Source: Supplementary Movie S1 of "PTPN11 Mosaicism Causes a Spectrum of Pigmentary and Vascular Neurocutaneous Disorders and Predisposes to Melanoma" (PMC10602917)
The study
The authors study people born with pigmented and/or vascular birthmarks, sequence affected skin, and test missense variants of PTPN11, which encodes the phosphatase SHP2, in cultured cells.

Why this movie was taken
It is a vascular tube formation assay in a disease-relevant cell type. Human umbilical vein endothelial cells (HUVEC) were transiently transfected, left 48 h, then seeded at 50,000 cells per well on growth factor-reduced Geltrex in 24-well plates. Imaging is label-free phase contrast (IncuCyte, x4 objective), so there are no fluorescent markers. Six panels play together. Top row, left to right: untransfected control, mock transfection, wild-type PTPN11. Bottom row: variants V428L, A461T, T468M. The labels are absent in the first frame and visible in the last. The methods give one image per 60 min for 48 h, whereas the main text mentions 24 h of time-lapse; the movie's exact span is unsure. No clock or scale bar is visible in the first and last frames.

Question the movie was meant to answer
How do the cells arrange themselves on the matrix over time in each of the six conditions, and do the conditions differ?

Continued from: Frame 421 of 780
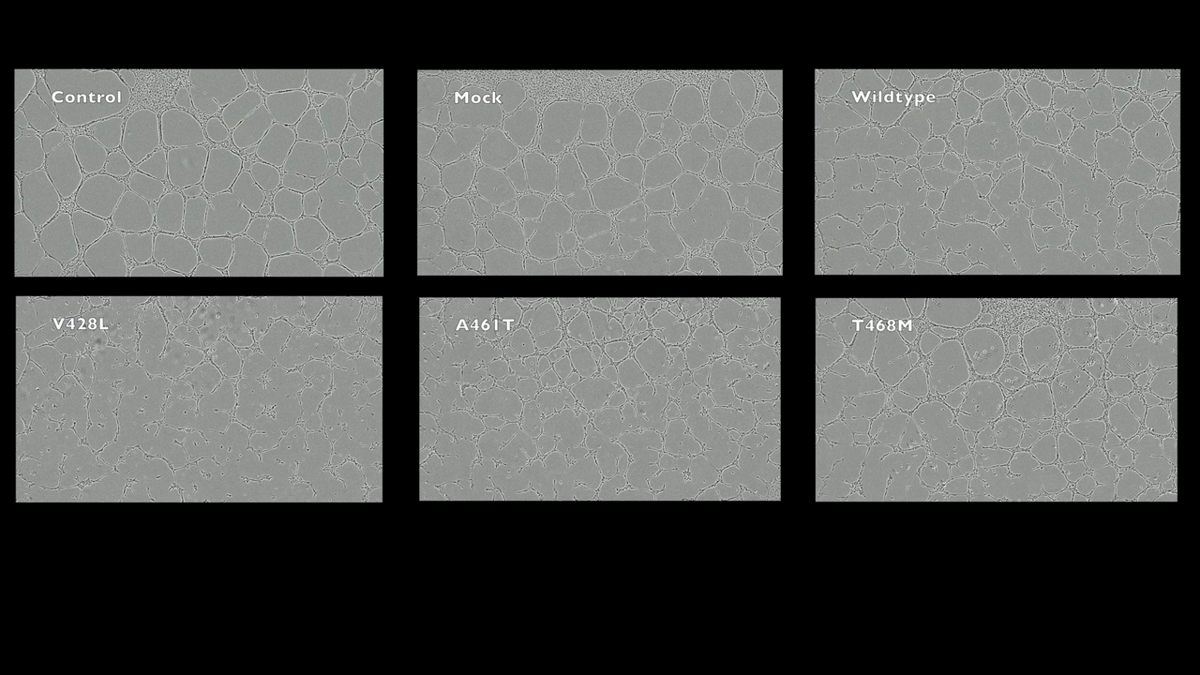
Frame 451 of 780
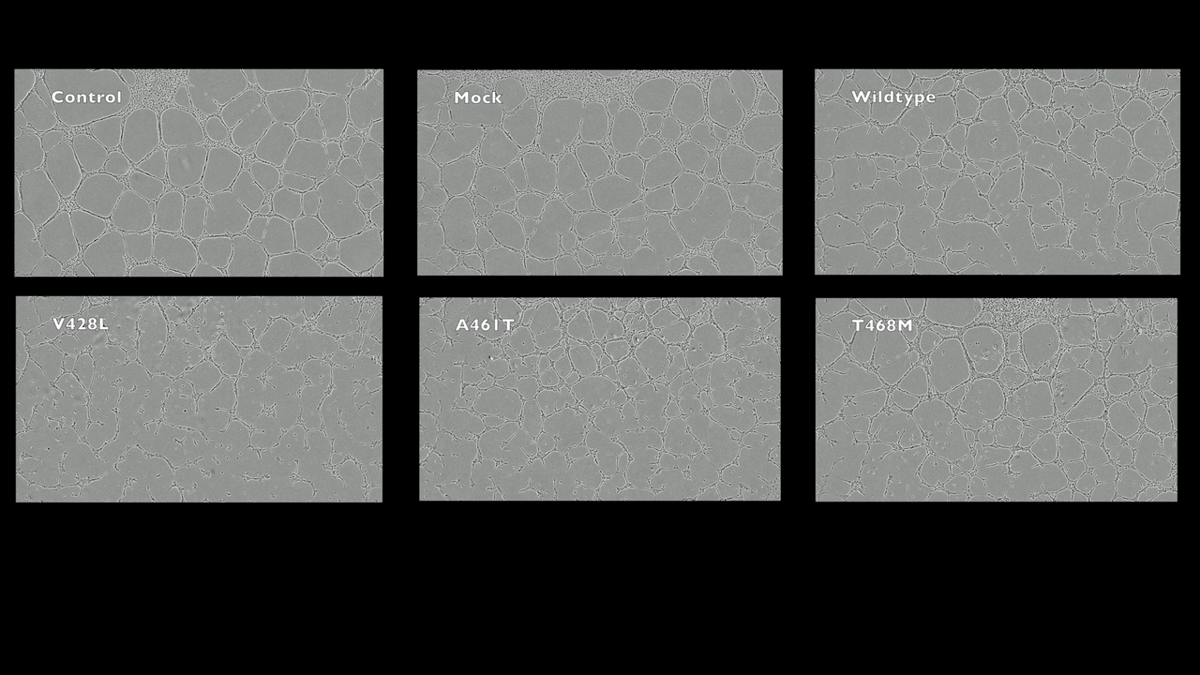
The control endothelial cells are holding their network in near balance, with almost no rewiring over this interval. Nearly every cord, junction and mesh keeps its neighbours, and even thin, interrupted strands spanning a mesh remain in place, as do short spurs that end inside one. Tension is therefore not removing every weak link. Some of these strands are probably single stretched cells still anchored at both ends and gripping the gel, carrying too little load to be pulled in.

T468M cells keep their main cords while the mesh below their crowded patch looks rounder and cleaner, consistent with slow continued traction there. Mock and A461T cells make only small local adjustments.

V428L cells keep their connected strings mainly in the upper half, with separate segments and compact clusters elsewhere. No clear new closure appears, but neither does broad retraction. Most wild-type open branches persist, yet two facing ends near the lower edge draw toward each other and almost close a square mesh. In a single imaging step the differences between conditions change little, with starting density still a confounder.

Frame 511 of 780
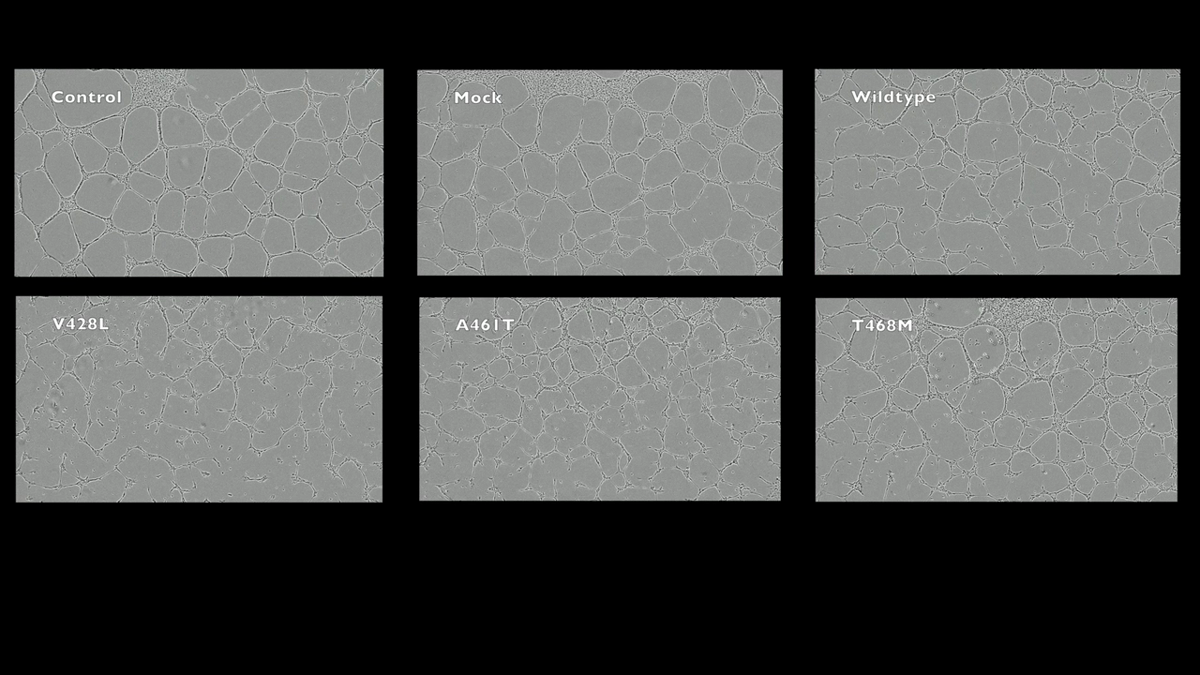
The mock endothelial cells keep their network under tension but still adjust its weakest links. Nearly all main cords and junctions hold their places, including a short spur that ends inside a large mesh, so adhesion to the gel can probably keep a cell stretched without a partner. Near the lower edge, spaces round out and a small ring becomes clearer, while a few thin strands between meshes look interrupted. Slow traction and slipping contacts would do this, but without wider collapse it is local trimming rather than regression.

Control and A461T cells also keep their layouts, and A461T still has a strand crossing one of its wider meshes. T468M cords remain intact around a mesh whose round bodies are now more conspicuous and lie in new places, which suggests drifting cells or debris, not cord breakdown.

Sparse cells are still connecting. In wild-type, the two facing ends near the lower edge meet and complete the square mesh, and a thin strand starts to join two neighbouring parts of the network. In V428L, branches below the central mesh draw together around a second one. More time therefore does rescue some connections, though many V428L segments stay alone.

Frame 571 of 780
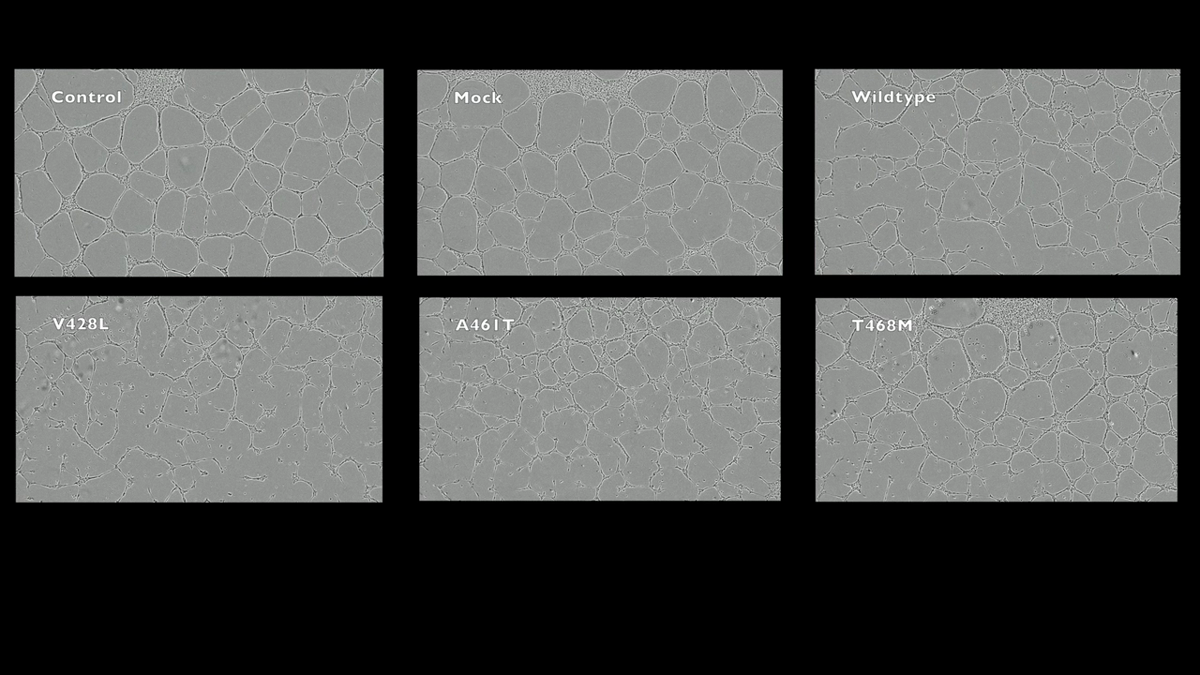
The mock endothelial network keeps its main framework while a few weak links give way. Near the lower edge, a thin bridge that had joined two cord junctions has parted into free ends, letting the spaces on either side run together. Strands across a nearby mesh have also grown fainter, and the short spur inside a large upper mesh persists but looks barely attached. Matrix adhesion can thus hold an unpartnered cell for a while, but probably creeps under its own contraction. The loaded cords around these losses remain, so this is still pruning rather than collapse.

Control, A461T and T468M cells keep their main cords. Most of the larger bodies have left the T468M mesh while small ones remain and its cords stay intact, and blurred bodies now lie over V428L, supporting drifting cells or debris.

V428L now holds several closed meshes in its upper half, including the pair at the centre with firm borders, but remains open and fragmented below. In wild-type, the new strand between neighbouring parts of the network has become a taut cord, while other branches keep free ends. Losing links and gaining them thus go on side by side.

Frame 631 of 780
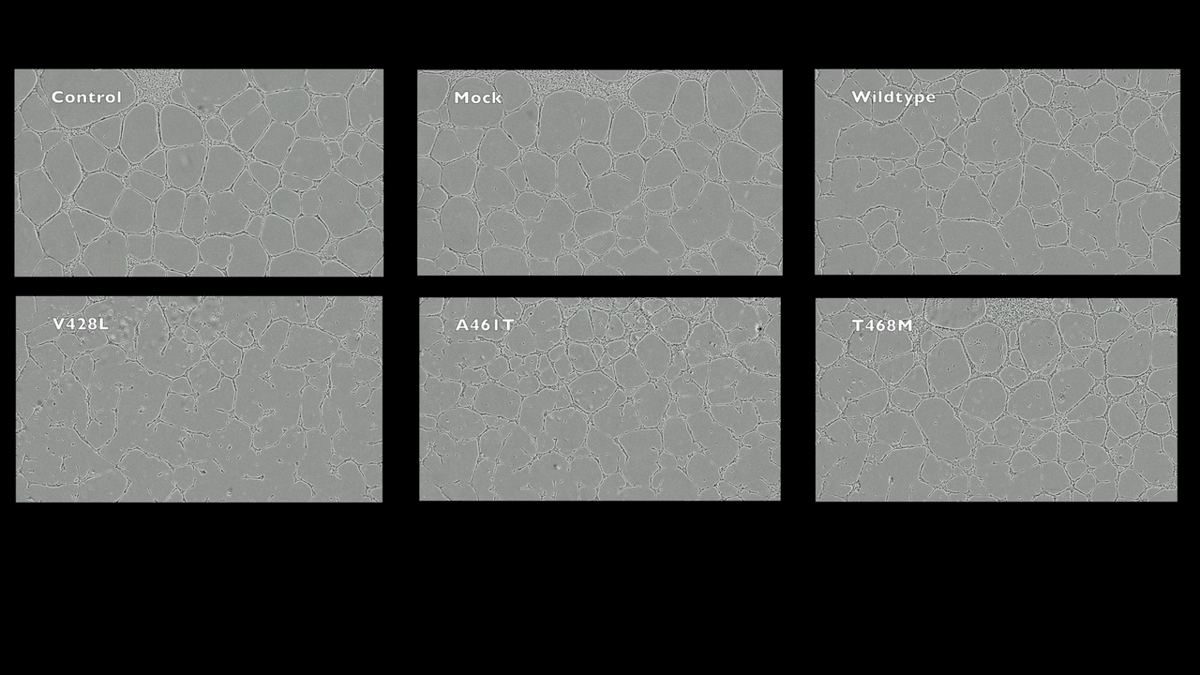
The mock and A461T endothelial cells keep most of their framework while individual thin links are lost or tried again. Inside an A461T mesh near the upper edge, a thin dividing strand is interrupted until mainly a short piece near one border remains, leaving the spaces on either side more open. A cell that loses one anchor probably recoils under its own contraction, faster than matrix adhesion can hold it. Two strands across the neighbouring wide mesh persist, so loss remains selective. Mock cells show gaps in some thin mesh borders, and the free ends of the parted bridge have not rejoined. Their unpartnered spur does the opposite: it extends into a fine thread that almost reaches the junction across the mesh, so a weakly held cell can still probe for a new anchor.

Control and T468M cells keep their main cords. More small bodies lie over A461T, and the blurred ones over V428L have shifted; they may be loose cells or debris, so they do not establish cell death. V428L keeps its meshes in the upper half but stays fragmented below, and wild-type holds its recent connections alongside open branches.

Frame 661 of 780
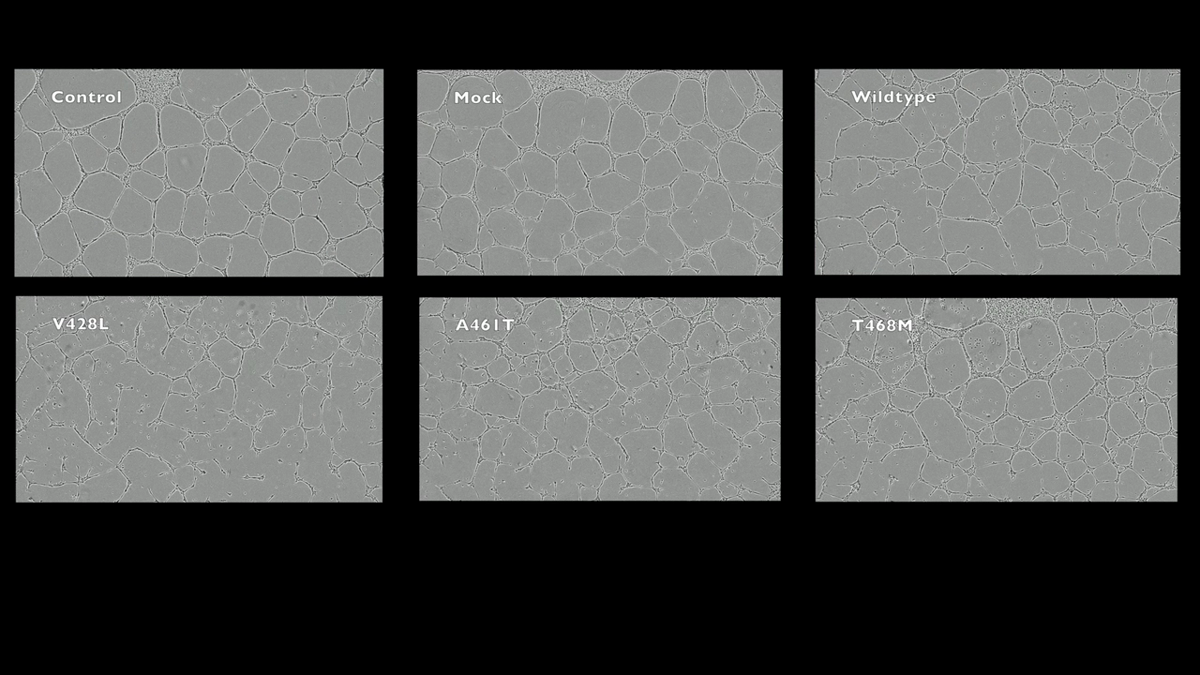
The control endothelial cells hold their network in near balance, with almost no rewiring. The main cords and junctions keep their places, and so do the weakest parts: interrupted strands between neighbouring meshes, a spur ending inside a lower mesh and a hooked free end near the right edge. Cell contraction there is probably matched by grip on the gel, so a gap in a strand does not commit it to recoil. In mock, the fine thread that had almost crossed a mesh draws back to a short spur, so its new anchor, if it formed one, did not hold. Pruning otherwise does not clearly spread, and it looks intermittent rather than the start of collapse.

V428L cells keep the same strings, meshes and open ends, while the blurred bodies above them scatter and shift. A dark body over A461T also disappears with the cords beneath it intact, again suggesting loose material. Small round bodies remain between the V428L strings; if some are dead cells, loss could add to the poor linking, but phase contrast cannot show that. Wild-type and T468M cells keep their layouts.

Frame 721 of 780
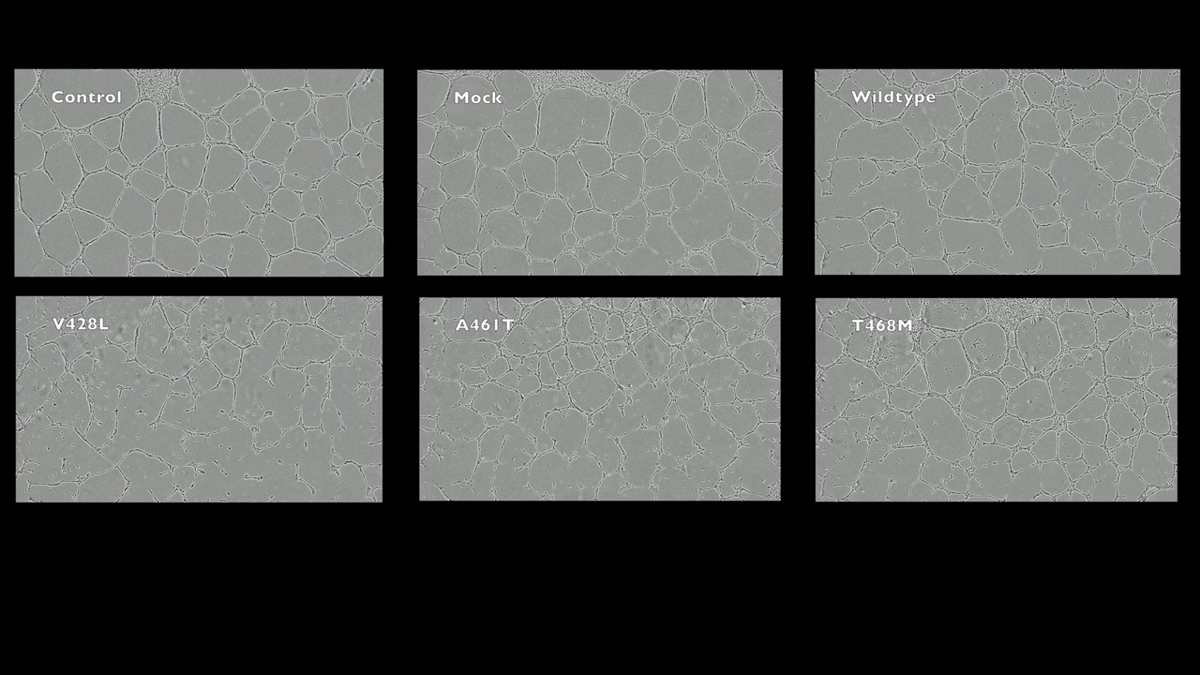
The wild-type endothelial cells now show the link loss seen earlier in mock and A461T. Near their lower edge, a branch running out from a square mesh was continuous and is now interrupted, leaving short separate pieces, while the square mesh keeps its cords. Cells with few partners probably recoil when a contact slips, whereas a closed loop spreads the load. Matrix grip therefore holds wild-type branches only for a time.

Mock cells lose a weak link too: a thin strand of single stretched cells between two upper junctions, already beaded, now breaks and leaves a wide gap, so neighbouring meshes run together.

T468M cells keep their crowded patch, star-shaped hub and main cords, and even a thin, interrupted strand reaching out from the hub persists. Small bodies inside these meshes rearrange without the cords moving, so they are probably loose cells or debris.

Control cells hold their layout, and A461T keeps its main framework. V428L cells retain a connected upper region with several closed meshes but stay fragmented below, with more blurred bodies overhead partly hiding them. There is still no general regression, and the sparse part of V428L gains little.

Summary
Endothelial cells on basement membrane gel probably organise by gripping the matrix, contracting and linking to neighbours; phase contrast shows the shape changes but not the forces. Elsewhere, endothelial cells visibly drag Matrigel under them, and blocking contractility stops networks on fibrous matrices [PMC6327038]. The movie holds 25 images, one per 30 frames, so at one image per hour it spans 24 h, as the main text says, not 48 h. Cells start scattered and mostly rounded (frame 1). Untransfected cells chain by frame 31 (1 h), with mock close behind, and both enclose meshes by 61-91 (2-3 h). T468M follows by 91, and A461T by 151 (5 h) where it is crowded. Until about 301 (10 h) cords tighten and meshes widen and merge. Connected networks then persist with selective link loss to 721 (24 h), without general regression. Sparse regions keep connecting meanwhile: V428L and sparse A461T close meshes mainly from 301 to 571, and wild-type joins further branches from 241 to 571.

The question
The movie answers partly. All six conditions change from scattered cells to elongated, linked ones, but they differ in pace and completeness. Control and mock form regular closed networks early and keep them. T468M forms a comparable network, and A461T arrives later but becomes well connected. Wild-type is slower and keeps more open ends in its sparse half. V428L is the clearest outlier, fragmented at 151, and still open in its lower half at 721 although several meshes have closed above. V428L also began with only about half as many cells in view as the others. Where its starting density matches the sparse halves of wild-type and A461T, its early lag is similar and it closes meshes too. Low density could therefore explain much of its shortfall, and with one field per condition the movie cannot assign the rest to altered SHP2.

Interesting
First, V428L cells elongate hours before they connect, and connection then spreads where cells are closer together. Elongation and linking may be separable steps, with linking limited by distance between neighbours. Cell density is a known limiting factor in this type of assay [PMC6468051]. I am confident of the order, moderately of the density link and not of any SHP2 effect. Density-matched seeding with measured SHP2 expression, VE-cadherin imaging and SHP2 or MEK inhibition would test it.

Second, wild-type trails mock, T468M and eventually A461T in its sparse half. Extra SHP2, plasmid stress or sparse seeding could slow linking; in bovine aortic endothelial cells with blocked FGF signalling, added SHP2 restored VE-cadherin junctions [PMC3358251], so weaker junctions are not the obvious prediction. My confidence is moderate for the lag and low for SHP2 itself. Empty-vector and catalytically inactive controls, with graded expression and replicate wells, would separate these.

Third, crowded patches at the upper edge of control, mock and T468M keep a packed core to 721 but shrink steadily: by frame 721 the control patch has lost about 70% of its area at 211, and the mock patch about 60%. Surrounding cords probably draw in edge cells or compact the patch, while balanced pulls or cohesion hold the core. My confidence is high for the shrinkage and low for mechanism. A seeding gradient with bead-based gel strain mapping and myosin inhibition would test it.

